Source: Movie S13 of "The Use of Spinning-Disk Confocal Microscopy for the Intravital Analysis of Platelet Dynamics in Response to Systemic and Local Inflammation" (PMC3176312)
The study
The authors label platelets inside living, anaesthetised mice and film them by spinning-disk confocal microscopy in several tissues, with and without the inflammatory stimulus LPS.

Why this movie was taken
It applies the antibody labelling method to the brain; a companion movie shows an untreated mouse. Here a C57BL/6 mouse received LPS (1 mg/kg, intravenous) 4 h before imaging. Vessels on the brain surface (pial) are viewed through thinned, unopened skull. Single panel, three colours overlaid: red, platelets (PE anti-CD49b, which can also label rare, larger, fainter NK cells); blue, neutrophils (Alexa Fluor 647 anti-Gr-1); green, endothelium (Alexa Fluor 488 anti-CD31). The vessel with bright green walls is an arteriole; dim green walls mark postcapillary venule. Colours are captured one after another, so a fast-moving object may appear displaced between colours. 20× water objective; scale bar 20 µm. No clock is printed and the frame interval is not stated.

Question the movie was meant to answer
After LPS, how do platelets and neutrophils behave in each type of brain vessel, with respect to the vessel wall and to each other?

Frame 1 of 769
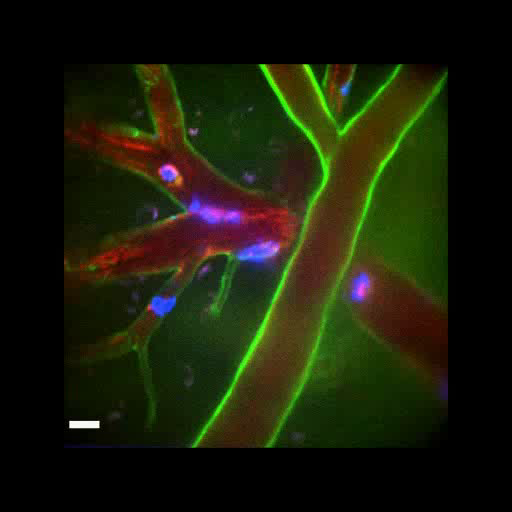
This is the blood circulation on the brain surface. An arteriole, with strong CD31 along its smooth walls, delivers blood under high shear, while fainter-walled postcapillary venules collect it from converging tributaries at lower shear. Normally, platelets and neutrophils pass through brain venules with little attachment. Four hours after LPS, venular endothelium is probably activated: in other studies, LPS and the cytokines it induces raise selectins and ICAM-1, which capture neutrophils, and P-selectin on activated platelets can bind neutrophil PSGL-1. The movie tests whether such contacts form here, and in which vessels.

The system already looks inflamed on the venous side only. Gr-1-positive neutrophils sit along the venule wall, at the junction where two tributaries merge, and across much of a narrow side branch, where a much fainter Gr-1 body lies just downstream. Another lies in the segment beyond the arteriole, probably the same venule emerging from beneath it, and one in the small dim-walled vessel between the arteriole's branches. The arteriole lumen holds only diffuse platelet signal, as expected if its platelets pass too fast to resolve. CD49b signal overlaps or rims several venular neutrophils, suggesting attached platelets, although overlap in depth could mimic this. The neutrophils' compact, well-resolved outlines suggest slow movement or arrest; a single frame cannot separate rolling from firm adhesion. Reddish streaks in the venules probably mark flowing platelets, some possibly held at the wall.

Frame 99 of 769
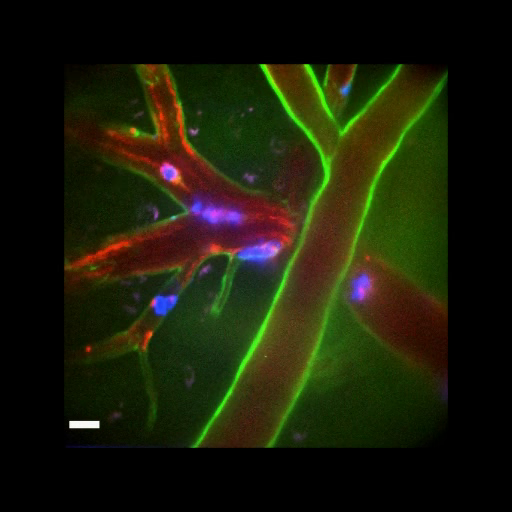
The neutrophils are now best explained as firmly arrested rather than rolling: the cell in the upper tributary, the row at the junction, the wall cell beside the arteriole and the one in the narrow branch all hold their places while flow continues around them. In other inflamed venules, integrin binding to ICAM-1 provides this hold; it is probably at work here.

Platelets behave in two ways. Most are still flowing, since bright CD49b streaks appear along different tributaries and then vanish. One streak bends around the narrow-branch neutrophil, so that cell has not sealed the lumen. Other platelets stay: a CD49b-positive patch brightens and persists at the wall beside the branch mouth, and the upper neutrophil keeps its rim, with a tail pointing downstream. Such persistence favours platelets attached to neutrophils over chance overlap, although antibody binding to the neutrophils themselves remains possible. The arteriole wall still shows no arrested cells.

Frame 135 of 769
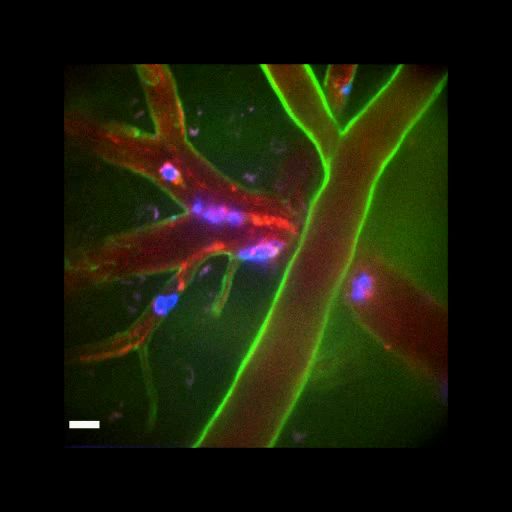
The inflamed venule keeps its neutrophils fully arrested, while most platelet traffic remains brief. Platelet streaks fade from the two upper tributaries and the lower one, then bright CD49b signal appears just downstream of the neutrophil row and extends along the merged stream. These are probably platelets travelling or slowing in the seam where the tributary flows meet, in the lee of the neutrophils. A similar patch nearby came and went earlier, so this is not yet evidence of a growing aggregate.

Neutrophils differ in how they hold platelets. The upper cell keeps its CD49b rim and short downstream tail, whereas the narrow-branch cell has lost the signal at its edges, even as platelets appear on both sides of it. This difference weakens the idea that the antibody simply labels all neutrophils, and fits selective platelet attachment, perhaps through P-selectin and PSGL-1. The platelet patch at the branch mouth also persists. No cells arrest in the arteriole.

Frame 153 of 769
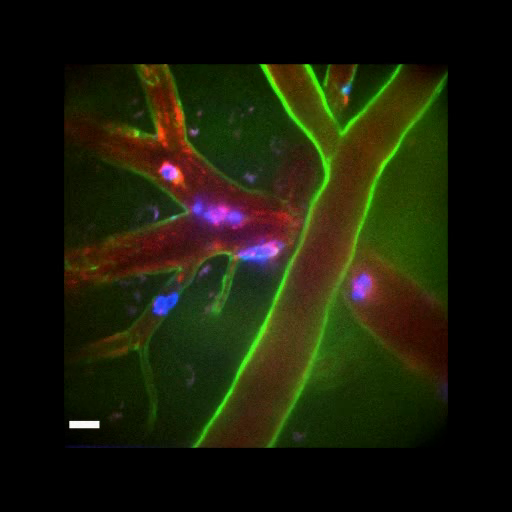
The venule clears its loose platelets while its neutrophils stay arrested. The bright CD49b seam downstream of the neutrophil row thins, breaks up to leave a few round spots, then fades to diffuse streaks. Those platelets were therefore passing or only briefly slowed; a stable thrombus should have stayed or grown. New platelet streaks line the upper tributaries and the far wall, so supply continues.

The patch at the branch mouth has also shrunk to a faint remnant, so its hold was weaker than I suggested earlier. In the narrow branch, platelets fade from both sides of the neutrophil, which remains bare.

By contrast, CD49b stays on the upper neutrophil and its tail, and looks stronger there and on the middle cell of the row at the end. A few platelets may have joined, but one time point cannot exclude flowing platelets overlapping in depth. Durable platelet retention here thus favours certain arrested neutrophils over the open venule wall. The arteriole still holds none.

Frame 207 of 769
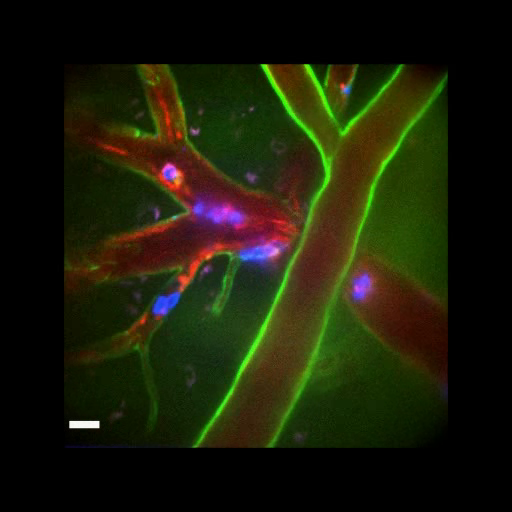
Platelets now gather in the narrow branch, but not directly behind its bright neutrophil: they collect at the downstream edge of the faint Gr-1 body lying between it and the venule. From early in this interval a CD49b spot there brightens and stays, and it finally extends as a band out of the mouth and along the venule wall toward the wall neutrophil. The faint body is probably a Gr-1-low leukocyte or one partly out of focus, so the platelets may be tethered to it, tethered to the wall, or lingering in the slower flow behind it. More platelets appear upstream of the bright neutrophil, so blood probably still squeezes past. That neutrophil itself carries little CD49b. The long band is new, and could be a passing stream.

The upper neutrophil keeps its rim and tail, supporting durable attachment; the signal now reaching from it toward the row may be flowing platelets. Single platelets also show briefly on the far wall and beyond the row, then vanish. In the junction row the middle neutrophil edges a few micrometres toward the lead cell, so it creeps rather than being locked in place; the other neutrophils stay arrested, and the arteriole wall holds none.

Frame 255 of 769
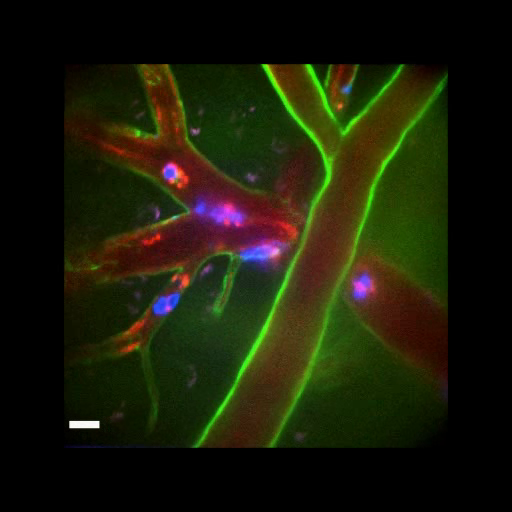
Platelets are being retained on several arrested neutrophils while the free traffic passes by. The band leaving the narrow branch soon disappears, so it was a passing stream, but the CD49b spot downstream of that branch's neutrophil persists throughout at a roughly constant size, beside the faint Gr-1 body. Platelets are therefore held or trapped there, whether by that body, the wall or slow flow.

The upper neutrophil's tail now resolves into a few round, platelet-sized bodies that stay together against the flow, strong evidence for attached platelets rather than diffuse labelling. In the junction row, small CD49b spots appear late at the downstream edge of the middle cells, and the neutrophil beyond the arteriole gains central signal that persists to the end of this interval. These probably mark new tethering, perhaps through P-selectin and PSGL-1, though the row's spots are recent.

The bare venule wall holds platelets poorly: two spots settle on the lower tributary wall, one remains briefly, then both are gone. The row's middle neutrophil continues its slow creep downstream, closing on the lead cell; the other neutrophils stay arrested, and the arteriole wall holds no arrested cells.

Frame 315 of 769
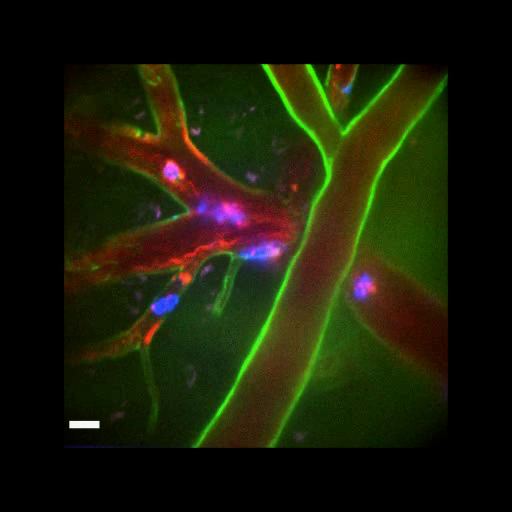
The arrested neutrophils keep their hold, but platelet attachment to them proves reversible. The upper neutrophil's trailing platelets stay clustered for most of this interval, then dwindle to a remnant by the end, while CD49b persists on the cell body and now overlaps more of it. Probably the outer platelets, held only by weak tethers or by each other, detached under shear, while those bound directly to the neutrophil remained; rearrangement around the cell is also possible. The junction row keeps a spot at its downstream end, and the neutrophil beyond the arteriole keeps its signal, supporting real tethering at both.

In the narrow branch, the platelet spot in the neutrophil's lee endures, while platelets on the other side keep changing. One passes through the thin capillary joining there, so this is still perfused.

Long streaks now trace the far wall and the lower tributary past the branch mouth, probably platelets moving along slower near-wall flow rather than adhering. The arteriole wall still holds none.

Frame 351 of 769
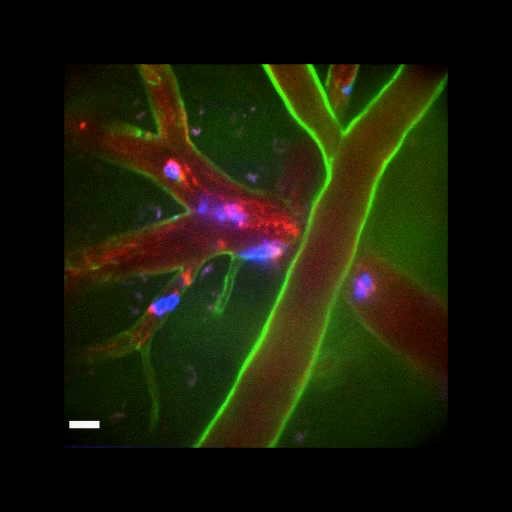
The inflamed venule is exchanging platelets at its arrested neutrophils, not building a thrombus. Apart from slow creep in the junction row, the neutrophils hold their places. The upper one keeps CD49b on its body throughout, but its trailing platelets briefly cluster again, dwindle, then reappear as a thin strand reaching toward the row and finally as separate spots. The platelets shed earlier are therefore replaced, though some of these may only be passing close by. The neutrophil beyond the arteriole loses the bright CD49b it had gained, so retention there is reversible even on the cell itself. Reversible tethers, perhaps P-selectin to PSGL-1, would fit this turnover.

In the narrow branch, the platelet spot beside the faint Gr-1 body persists, now narrower, while those upstream still come and go. A small CD49b spot late at the bright neutrophil's upstream edge may be a platelet binding or simply caught there.

A faint patch near the branch mouth repeatedly outlasts passing streams, so the venule wall may retain a few platelets after all. The dense platelet signal downstream of the row appears only at the end; an earlier one dispersed. The arteriole wall still holds no arrested cells.

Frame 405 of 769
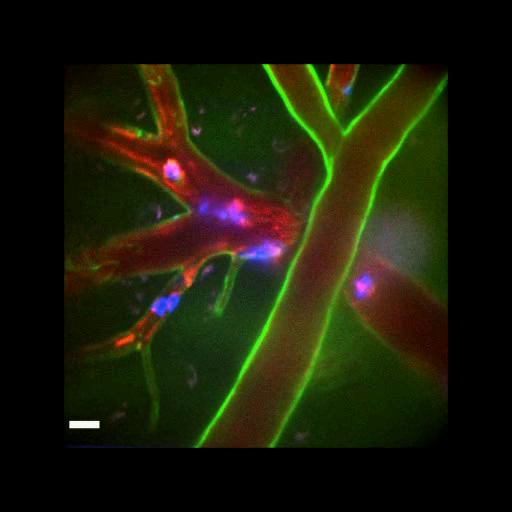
The arrested neutrophils keep or regain closely bound platelets as loose ones wash away. The upper cell's trailing platelets are gone early, and the dense signal downstream of the row disperses again without forming a thrombus. CD49b nevertheless spreads over more of the upper cell's body, and the row's downstream end now carries two discrete spots that last, making its recent tethering more convincing. The cell beyond the arteriole starts this interval with little CD49b, then regains bright central signal, as expected if new platelets tether where earlier ones were lost. P-selectin binding to PSGL-1 could explain this.

The wall stays less adhesive: single platelets appear on the far wall and at the fork between tributaries, where flow is probably slow, then disappear.

In the narrow branch, the supposed single neutrophil shows its cleft more clearly, and it covers about twice the area of the round upper neutrophil, so it is probably two touching cells. Its upstream CD49b spot is lost, while platelets persist downstream beside the faint Gr-1 body.

The arteriole wall holds no arrested cells; the new haze beside it is too defocused to indicate leukocyte exit.

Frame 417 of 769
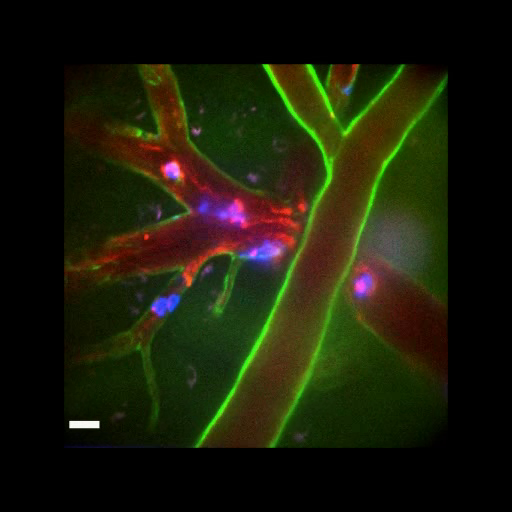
The venule sends another wave of platelets past its arrested neutrophils without clotting. CD49b streaks leave the upper-left tributary, line both walls of the neighbouring one, then appear as separate parallel tracks where the merged venule dips beneath the arteriole. These tracks fit platelets carried along laminar streamlines, not a single aggregate; the earlier dense patches there were probably similar traffic. A platelet on the far wall and the elongated signal upstream in the narrow branch both vanish, so neither was firmly held.

In that branch, platelets in the lee of the cleft neutrophil, or pair, persist and again extend as a band along the venule wall. A CD49b spot on the neutrophil itself appears and is then lost, so contact there remains brief.

The upper cell, the row's downstream end and the cell beyond the arteriole all keep their CD49b, strengthening selective retention. A new spot on the wall neutrophil may be a fresh tether or a platelet from the passing band. One faint point touches the arteriole wall at the end, too recent to call adhesion.

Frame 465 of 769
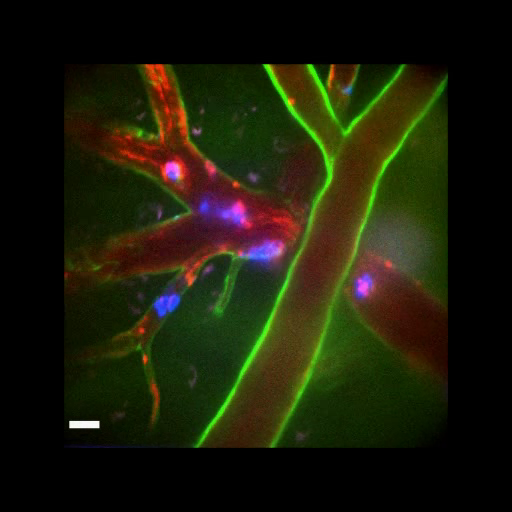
A new neutrophil is probably arriving in the narrow branch. Between two successive captures, early in this interval, a fresh Gr-1 lobe appears at the upstream side of the cleft pair, enlarging it by about a quarter. The group then shrinks back, and at the end a faint Gr-1 strand shows on its downstream side. The simplest reading is that a flowing neutrophil jammed against the pair and is now squeezing past it; a shape change of the pair alone is less likely.

The branch also stays perfused: platelets appear in the thin capillary and in the other feeder. Some collect at the upstream edge of the neutrophils but soon clear, while those downstream, beside the faint Gr-1 body, endure.

The upper cell holds CD49b over its body; a short tail re-forms, then is gone, consistent with reversible outer tethers. The row's downstream end and the cell beyond the arteriole also keep theirs, while the wall neutrophil's spot did not last.

A platelet at the tributary fork vanishes. The larger, faint CD49b body now on the far wall also carries weak Gr-1, so it is probably a leukocyte rather than a platelet cluster. The arteriole's earlier point was transient, and the new one on its branch wall is unproven.

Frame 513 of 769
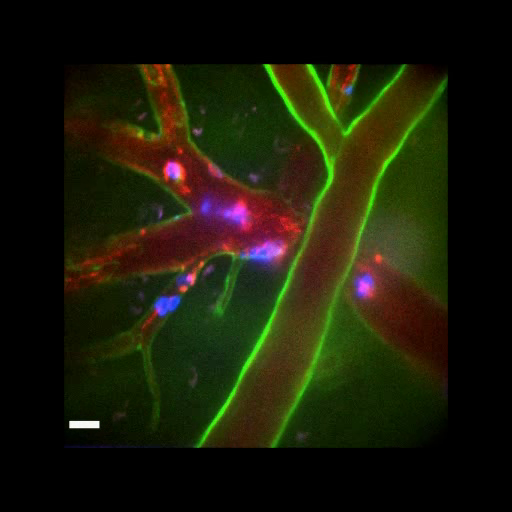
The neutrophil that jammed in the narrow branch now comes out on the downstream side. The Gr-1 strand there brightens into a distinct rounded body that moves slowly along the branch, about ten micrometres in this interval, while the cleft pair upstream returns to its former size and keeps its place. This size change favours one extra cell squeezing between the pair and the vessel wall over a cell of the pair dividing or leaving. It pushes in among the platelets already held beside the faint Gr-1 body, and CD49b lies along its edges, either bound to it or merely in contact. Passage this slow, in a vessel barely wider than the cells, probably reflects mechanical squeezing plus adhesion.

The body on the far venule wall stays, flattens and shifts only two or three micrometres downstream, so it is adhering or creeping. Its CD49b fades while weak Gr-1 remains, which makes a leukocyte, perhaps an NK cell or Gr-1-low monocyte, likelier than a platelet cluster.

Elsewhere platelet exchange continues: the upper neutrophil keeps its rim while outer platelets come and go, and dense streams beyond the row disperse. The point on the arteriole's branch wall is gone.

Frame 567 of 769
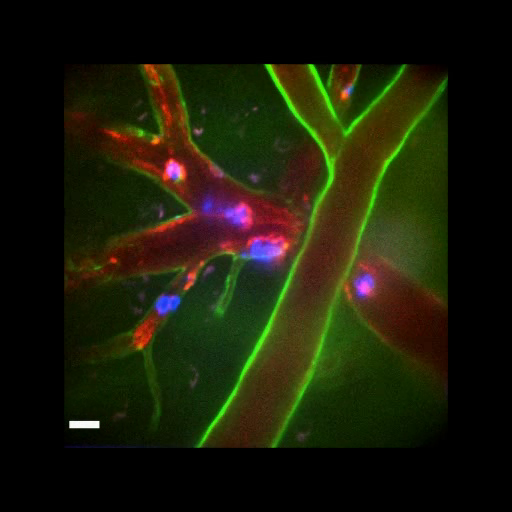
The neutrophil that squeezed through the narrow branch now travels along the inflamed venule. It leaves the branch mouth and advances in uneven steps of roughly 2-14 micrometres per capture, dimming mid-way as it leaves the focal plane, until it touches the upstream, luminal side of the arrested wall neutrophil. Free flow would carry it out of view within a capture, so it is probably rolling or weakly tethered on the wall, perhaps through selectins. At the end it still shows as a hump on the wall neutrophil, so it has slowed or paused there.

The platelets in the branch remain after it leaves, beside the faint Gr-1 body, so the traveller was not what held them.

CD49b spots now fringe the wall group, perhaps new tethering. Platelets entering through a feeder pack upstream of the cleft pair, suggesting partial obstruction, but earlier collections cleared. A platelet at the tributary fork lingers longer than its predecessors. The upper neutrophil sheds its tail but keeps its rim. Brief CD49b streaks touch the arteriole wall at its fork, then vanish; no leukocyte arrests there.

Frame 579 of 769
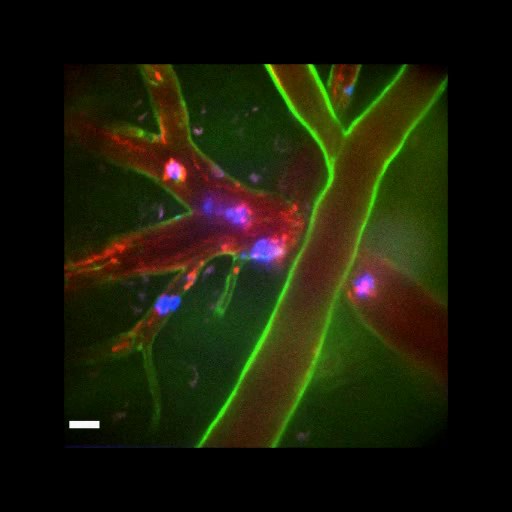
The narrow branch clears its upstream platelet pack while the cleft pair stays put, so the packing I read as partial obstruction was temporary. The dense CD49b first thins to a strand and then leaves scattered spots, with an elongated platelet signal in the feeder at the end. Most platelets probably squeezed past the neutrophils, but the images are too widely spaced to show their route, and the feeder signal could be either new arrivals or brief backflow. The platelets downstream, beside the faint Gr-1 body, remain, so their retention does not depend on that upstream pack.

The travelling neutrophil has nearly stopped against the wall neutrophil. Its extra Gr-1 shifts only a few micrometres, filling the luminal side and making the pair look more compact; contact with the arrested cell, or with the wall beside it, is slowing it. The group loses part of its CD49b fringe, making some of those contacts reversible.

A platelet spot appears in the small vessel joining beside this group, while the one at the tributary fork is largely gone. The upper neutrophil keeps its CD49b rim, and the arteriole wall still holds no arrested cells.

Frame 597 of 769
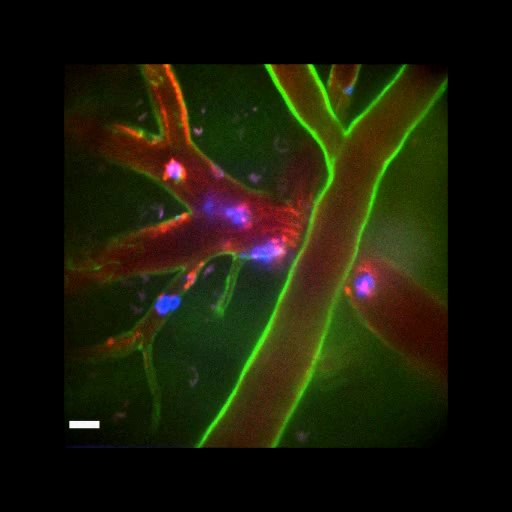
The travelling neutrophil leaves the wall neutrophil and continues downstream. It pauses there through the first part of this interval, then Gr-1 appears past the group's downstream tip, where the venule dips beneath the arteriole, and by the end that is gone. The wall neutrophil returns to its previous longer, flatter shape and size, so only the original cell remains. The visitor therefore paused without arresting firmly, probably rolled or detached, and passed under the arteriole out of focus. CD49b stays at the wall neutrophil's downstream end.

Platelet traffic moves between streamlines: streaks run in mid-lumen of the upper tributary, then hug its far wall, while the lower tributary's dense streak fades. A platelet near the tributary fork is replaced by a streak along that wall, so it gives no evidence of firm adhesion. Platelets gathering upstream of the upper neutrophil also vanish, leaving its lasting CD49b rim.

Beside the neutrophil beyond the arteriole, a CD49b band shrinks to a wall spot, perhaps a short-lived tether. The narrow branch's upstream side stays mostly clear, while the platelets downstream of its neutrophils persist. The arteriole wall holds none.

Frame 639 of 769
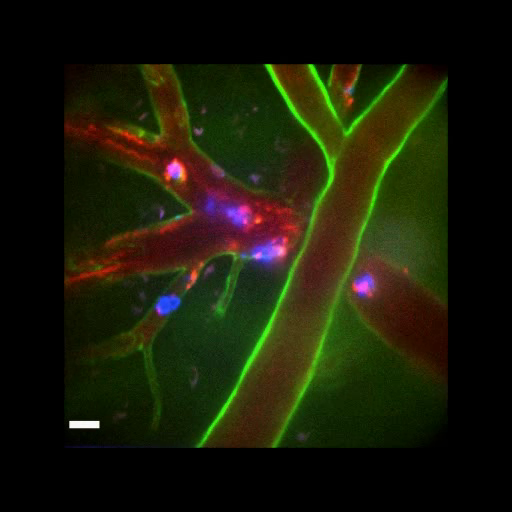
The venule keeps its platelet-bearing neutrophils arrested while wall contacts prove short-lived. The wall spot beside the neutrophil beyond the arteriole swells, then shrinks and disappears. It therefore lasted longer than a passing platelet but was not stably held, whereas CD49b on the neutrophil itself remains. Similarly, a spot settles on the wall near the upper neutrophil, is briefly joined by a strand running downstream to the fork, then both are gone. The upper cell's rim persists, consistent with neutrophils retaining platelets better than endothelium.

The wall neutrophil keeps one steady outline, with CD49b concentrated downstream, so the visiting cell left it arrested and undisturbed. The junction row still creeps: its upstream cell inches downstream and dims, probably as it leaves focus. The faint far-wall leukocyte holds its place.

In the narrow branch, a band leaves and a platelet stream follows the venule wall, yet the platelets beside the faint Gr-1 body endure.

New spots beyond the row and beside the Gr-1-positive body in the small dim-walled vessel between the arteriole branches are too recent to call tethered. At the arteriole's fork, CD49b points touch the wall and vanish, so contacts there are brief.

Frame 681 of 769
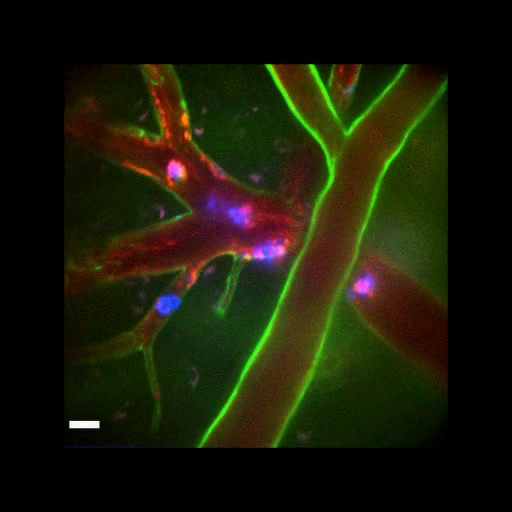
Another rounded Gr-1 cell comes into view beside the neutrophil beyond the arteriole. It is faint at first, then brightens into a separate body on that neutrophil's wall side, so it is a second leukocyte and not a protrusion. It could be the neutrophil that passed beneath the arteriole earlier, whose path and slow pace would fit, but it was hidden in between and its identity is unproven.

The upper tributary now sends its platelets along the walls: streaks run in its lumen and along its far wall, fade and recur, then break into separate spots lining both walls. This is probably near-wall traffic or slow rolling, but the spots are too recent to call adherent. A platelet on the far wall just downstream seems to advance only a few micrometres before a streak obscures it, so it may be translocating on weak tethers, though successive platelets could mimic this.

Retention still centres on neutrophils. The upper cell keeps its rim, and CD49b spreads over more of the wall neutrophil and of the one beyond the arteriole.

In the narrow branch, a platelet lingers near the capillary opening, then is gone; the cleft pair stays bare while the platelets downstream endure. The spots seen last time beyond the row and in the small dim-walled vessel have gone. The arteriole wall holds no arrested cells.

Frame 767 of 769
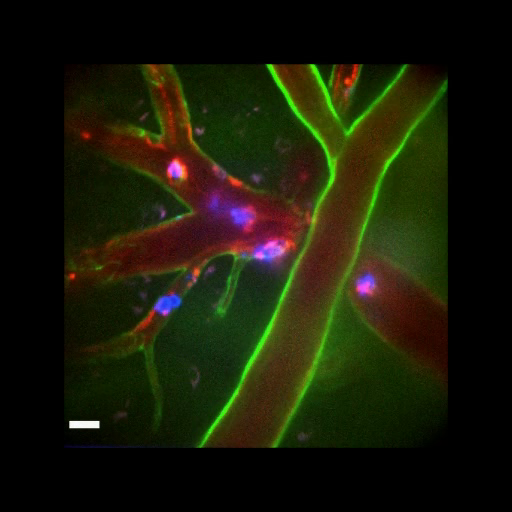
The inflamed venule ends with most neutrophils still arrested and several holding CD49b, but leukocytes are not all still. The rounded Gr-1 cell beside the neutrophil beyond the arteriole moves a few micrometres at a time around it and downstream along the wall, about 20 micrometres in all, then fades out of focus; this slow pace fits crawling or slow rolling. The neutrophil it passes stays put and keeps its platelets. In the junction row the upstream cell keeps creeping, and CD49b at the row's downstream end thins.

Elsewhere platelets exchange without building a thrombus. In the upper tributary they line one wall, clear, return briefly and clear again, which fits slow rolling or weak tethering better than firm adhesion. A dense collection forms between the upper neutrophil and the nearby wall, then disperses, leaving its rim. A platelet appears beside the far-wall leukocyte, then CD49b lies several micrometres downstream along the wall, possibly the same platelet creeping.

In the narrow branch, platelets repeatedly collect upstream of the cleft pair. Those downstream, beside the faint Gr-1 body, endure but shrink, so some are being lost.

The arteriole wall again holds no arrested cells. Overall, lasting contacts are venular and centre on leukocytes; the adhesion molecules remain inferred.

